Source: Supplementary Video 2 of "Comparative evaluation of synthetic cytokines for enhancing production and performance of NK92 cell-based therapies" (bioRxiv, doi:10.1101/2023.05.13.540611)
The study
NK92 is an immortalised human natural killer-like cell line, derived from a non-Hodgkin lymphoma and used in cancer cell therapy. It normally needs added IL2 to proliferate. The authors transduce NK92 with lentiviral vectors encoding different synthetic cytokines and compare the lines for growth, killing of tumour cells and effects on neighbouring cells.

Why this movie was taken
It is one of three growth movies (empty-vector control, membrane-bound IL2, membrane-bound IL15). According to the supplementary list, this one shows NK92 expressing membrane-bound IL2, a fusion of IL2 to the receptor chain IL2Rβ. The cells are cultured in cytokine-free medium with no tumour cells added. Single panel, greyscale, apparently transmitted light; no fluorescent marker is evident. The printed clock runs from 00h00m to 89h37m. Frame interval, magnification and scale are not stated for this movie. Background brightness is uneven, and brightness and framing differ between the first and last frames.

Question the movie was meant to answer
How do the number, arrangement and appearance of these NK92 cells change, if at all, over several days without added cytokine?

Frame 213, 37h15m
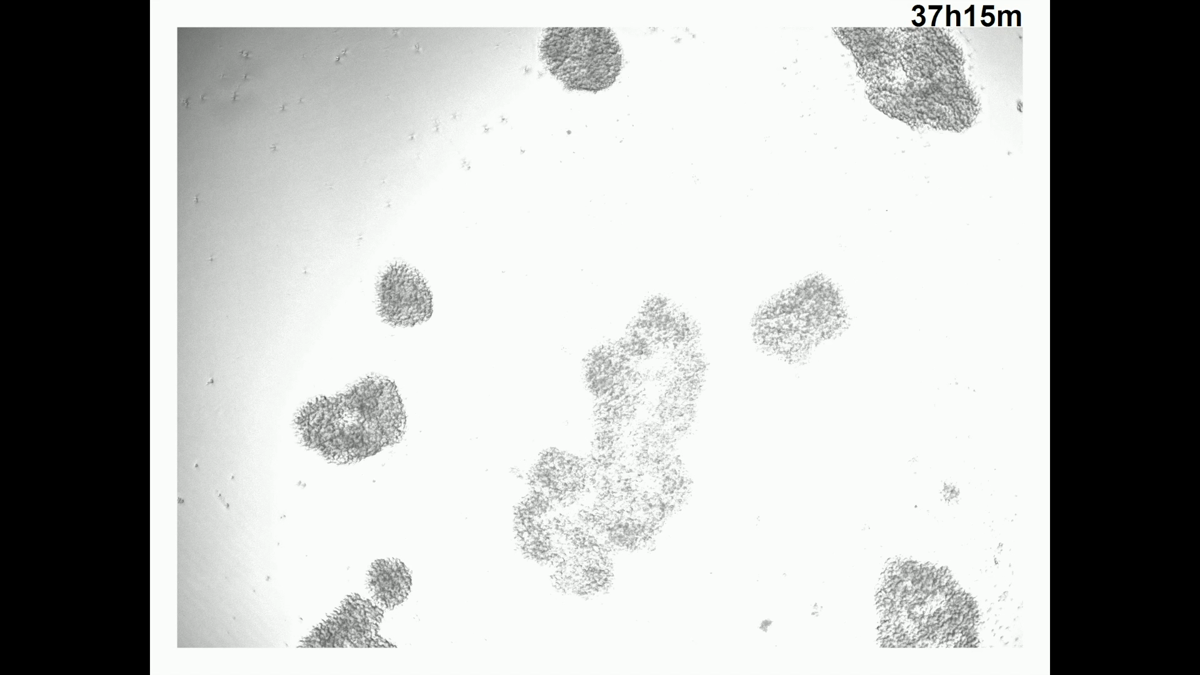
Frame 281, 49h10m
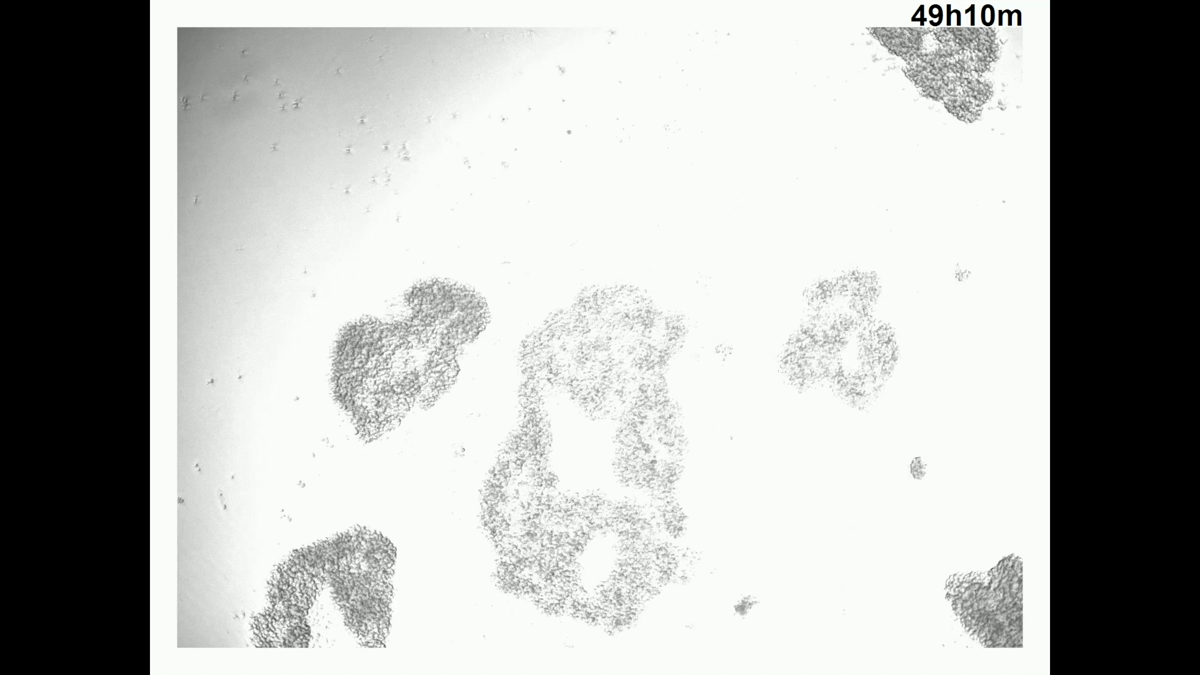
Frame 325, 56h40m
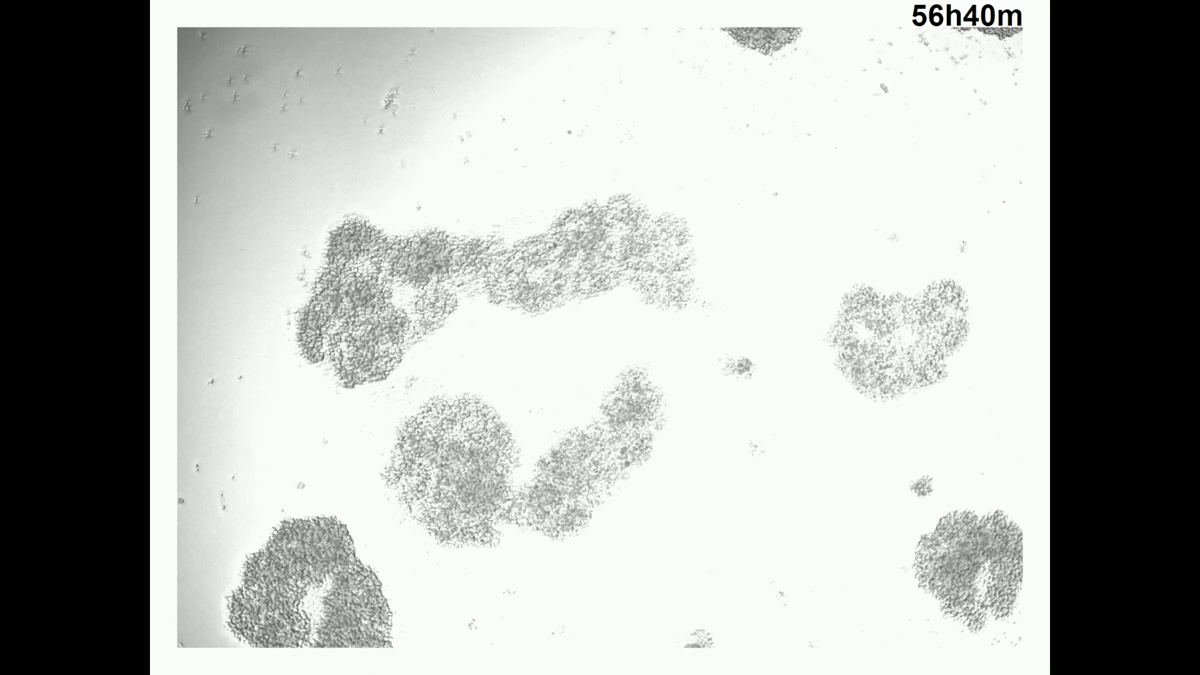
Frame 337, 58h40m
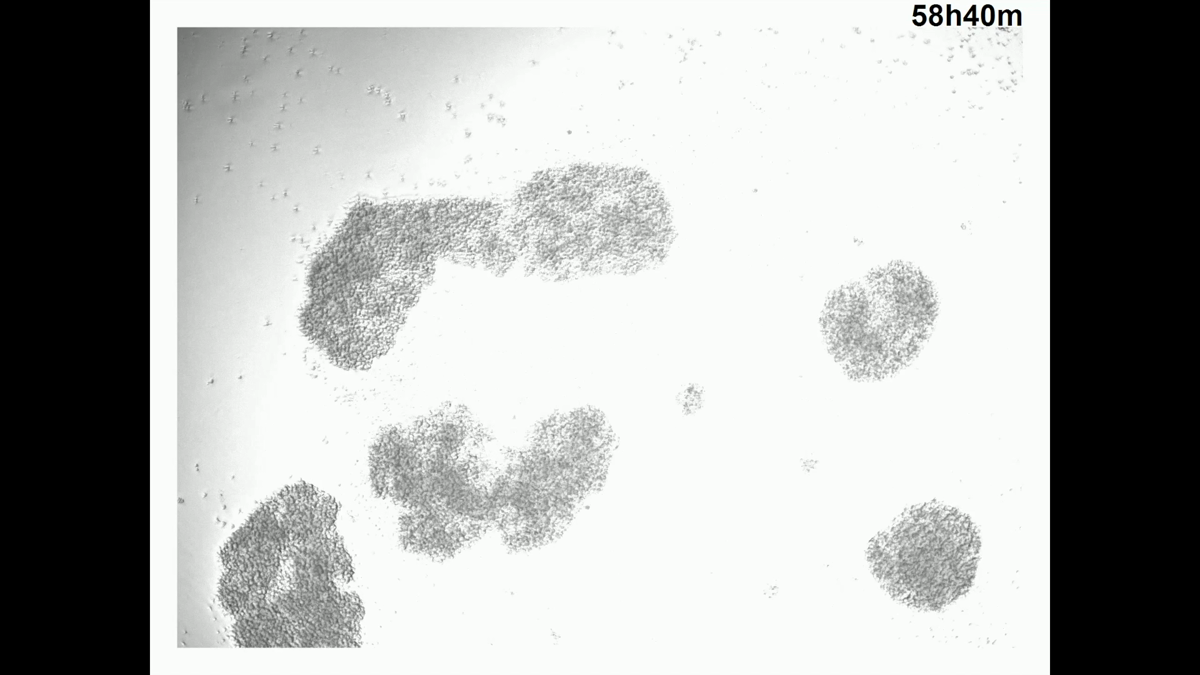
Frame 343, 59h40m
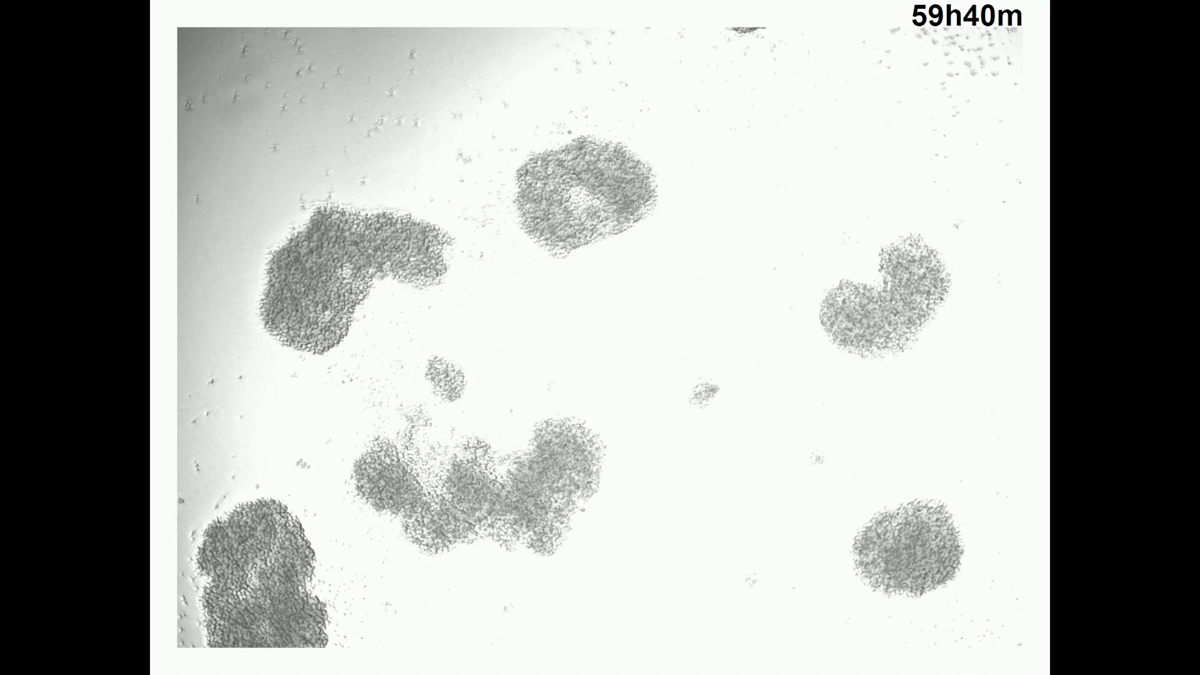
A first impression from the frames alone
The population seems to pass together through a wetting, dewetting and re-wetting cycle. Seen: aggregates are compact and rounded to about 25-31h. By 37-56h separate aggregates are broad, lobed or perforated: the left body is a ring at 51h40-54h10, the centre a loop, the lower-left an arch or horseshoe, the lower-right has a central slit and the far-right has a pale centre. By 61-66h most are filled, denser and rounder, and from 67h they spread again into skirts and carpet. Notes describe the individual fusions and openings, but unconnected bodies changing in the same direction at similar times suggests a shared cue. Established: cell aggregates can spread or round up as the balance of cell-cell cohesion and adhesion to the substrate shifts. Inference: a common change in adhesion, cortical tension, medium or secreted factors could set the phase. Re-compaction in the middle is harder to explain by steady growth or steady adaptation to the floor.

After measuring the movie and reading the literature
Loose cell rafts tighten before carpeting the floor
In one well of IL2-engineered NK92 cells, drifting open rafts of cells shrank in outline and mostly darkened at about 55-63 hours while loose cells appeared on the floor around them, before everything spread into a carpet; why this happened is untested.

The tests that would establish a shared cause are missing: no depth imaging, adhesion staining, chamber log or replicate wells, and no null test for the timing match between wells. What follows is mostly one well.

NK92 cells carrying membrane-bound IL2 gather into balls, fuse into broad rafts with holes, and end as a carpet. The first reader saw a reversal in the middle and proposed a wetting, dewetting and re-wetting cycle of the whole population. The reversal holds in part; the cycle is not supported.

Tightening falls inside a continuous run of 30-min images. Of four independent bodies, all three with measurable outlines shrank, and three of four darkened, with half-rise at 58h40 to 59h10. The fourth stayed flat in darkness while drifting across uneven light. Only the far-right body darkened (29 to 53) at nearly constant position and without visible fusion. Fixed marks, corner grey and drift show no jump in focus or light at onset.

Several measurements limit the claim. The sudden loss of hole area at 54-55 h comes largely from the central loop breaking open, not filling. Large bodies stayed irregular: 12 of 12 detections at 57-60 h were still scored open, and half at 60-66.7 h. Darkness is clipped and is not thickness.

The first 'wetting' is doubtful. Holes appear between 37 and 50 h in different bodies, but sampling was 6-hourly until 37 h. The one early track fully in frame drifted about 9 px per 30 min both while open and while tightening; three of three tracks slowed only after 67.5 h. Small objects on the floor began to rise at about 55-57 h and more than tripled by 62.7 h, so dispersal overlaps tightening instead of following it.

Other wells agree only in part. One large mbIL15 body lost its pale patches and shrank between 57.7 and 63.7 h, but that well had floor film earlier. In the empty-vector well clumps shrank faster from about 57 h, but floor cells stopped increasing. Eight of nine fitted breaks lie at 53.5-60 h, in a search window of 48-64 h: a lead for ageing medium or the incubator, not proof.

The paper reports clumps and later spreading as overgrowth; Fig. 3A shows 37 and 85 h only. Precursor-film spreading and integrin-held leukocyte domains are known. Eight searches found no such NK92 sequence. Next: replicate wells, logged chamber, medium replaced at 50 h, and depth imaging.

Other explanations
1. Event in the stage incubator (temperature, CO2, evaporation), 20%. For: 8 of 9 broken-line fits over three wells break at 53.5-60 h. Against: the search window was only 48-64 h, no null was run, R2 gains are 0.29-0.87, and directions differ (floor count rises in two wells, plateaus in the third). Not excluded.
2. Cell-intrinsic or density-driven maturation under cytokine signalling, 20%. For: the raft stage is present in both cytokine wells and absent in the empty-vector well. Against: the empty-vector clumps also change rate at about 57 h. One well each.
3. Geometry: fused loops break, curl and round up, 15%. For: loop rupture at 54-55 h, fused arms. Against: far right darkened without visible fusion.
4. True wetting-dewetting-rewetting on the floor, 5%. Against: far right drifts equally fast while open and while compacting (1 body fully in frame); floor cells rise during compaction.
5. Focus, light or display artefact, 5%. Against: marks, corner grey, drift. For caution: clipping; wall-edge sharpness in mbIL15 drifted from 23 to 27, and its corner grey dipped to 141 at 57.7 h, when a clump is near that corner.
6. Handling at 66h40-67h37: cannot cause compaction, which began about 10 h earlier; darkness was already falling from about 64 h.

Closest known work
Nearest: the source preprint (10.1101/2023.05.13.540611, opened): clumps, then spreading as overgrowth. Left as new: the tightening between the two, overlapping with floor-cell appearance.
PMC5691206 (opened): cell aggregates spread on fibronectin by a precursor monolayer. Same: late skirts. Differs: adherent aggregates, no preceding compaction in the passages read.
PMC10543314 (opened): reversible monocyte domains, beta2-integrin adhesion plus soluble inhibitors. Same: leukocyte aggregates with local adhesion and shared signals. Differs: monocytes on soft gel; its abstract says the pattern is unique to monocytes and not NK cells.
PMC11555828 (opened): NK-92MI aggregates; large static ones lose viability inside by day 14. Differs: no open-tighten-spread sequence in the passages read.
PMC6143661 (search opening only): LFA-1/ICAM-1-dependent T cell aggregates.
Eight searches found no such NK92 sequence; several returned off-topic papers, so this is weak evidence of absence.

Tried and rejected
Hole area as the measure of filling: rejected, the large drop coincides with loop rupture. Area baseline at 54 h: rejected, it includes holes. Area totals before 43 h: unusable, the mask caught the uneven background (a false 43k px body). Integrated darkness as mass: rejected, clipping. Synchronous opening: not supported, but not strictly excluded given 6-hourly images. Lower-right darkness timing: unusable because of drift through uneven light. Broken-line timing between wells: suggestive only, no null. Focus, light and session break as cause of compaction: not supported.

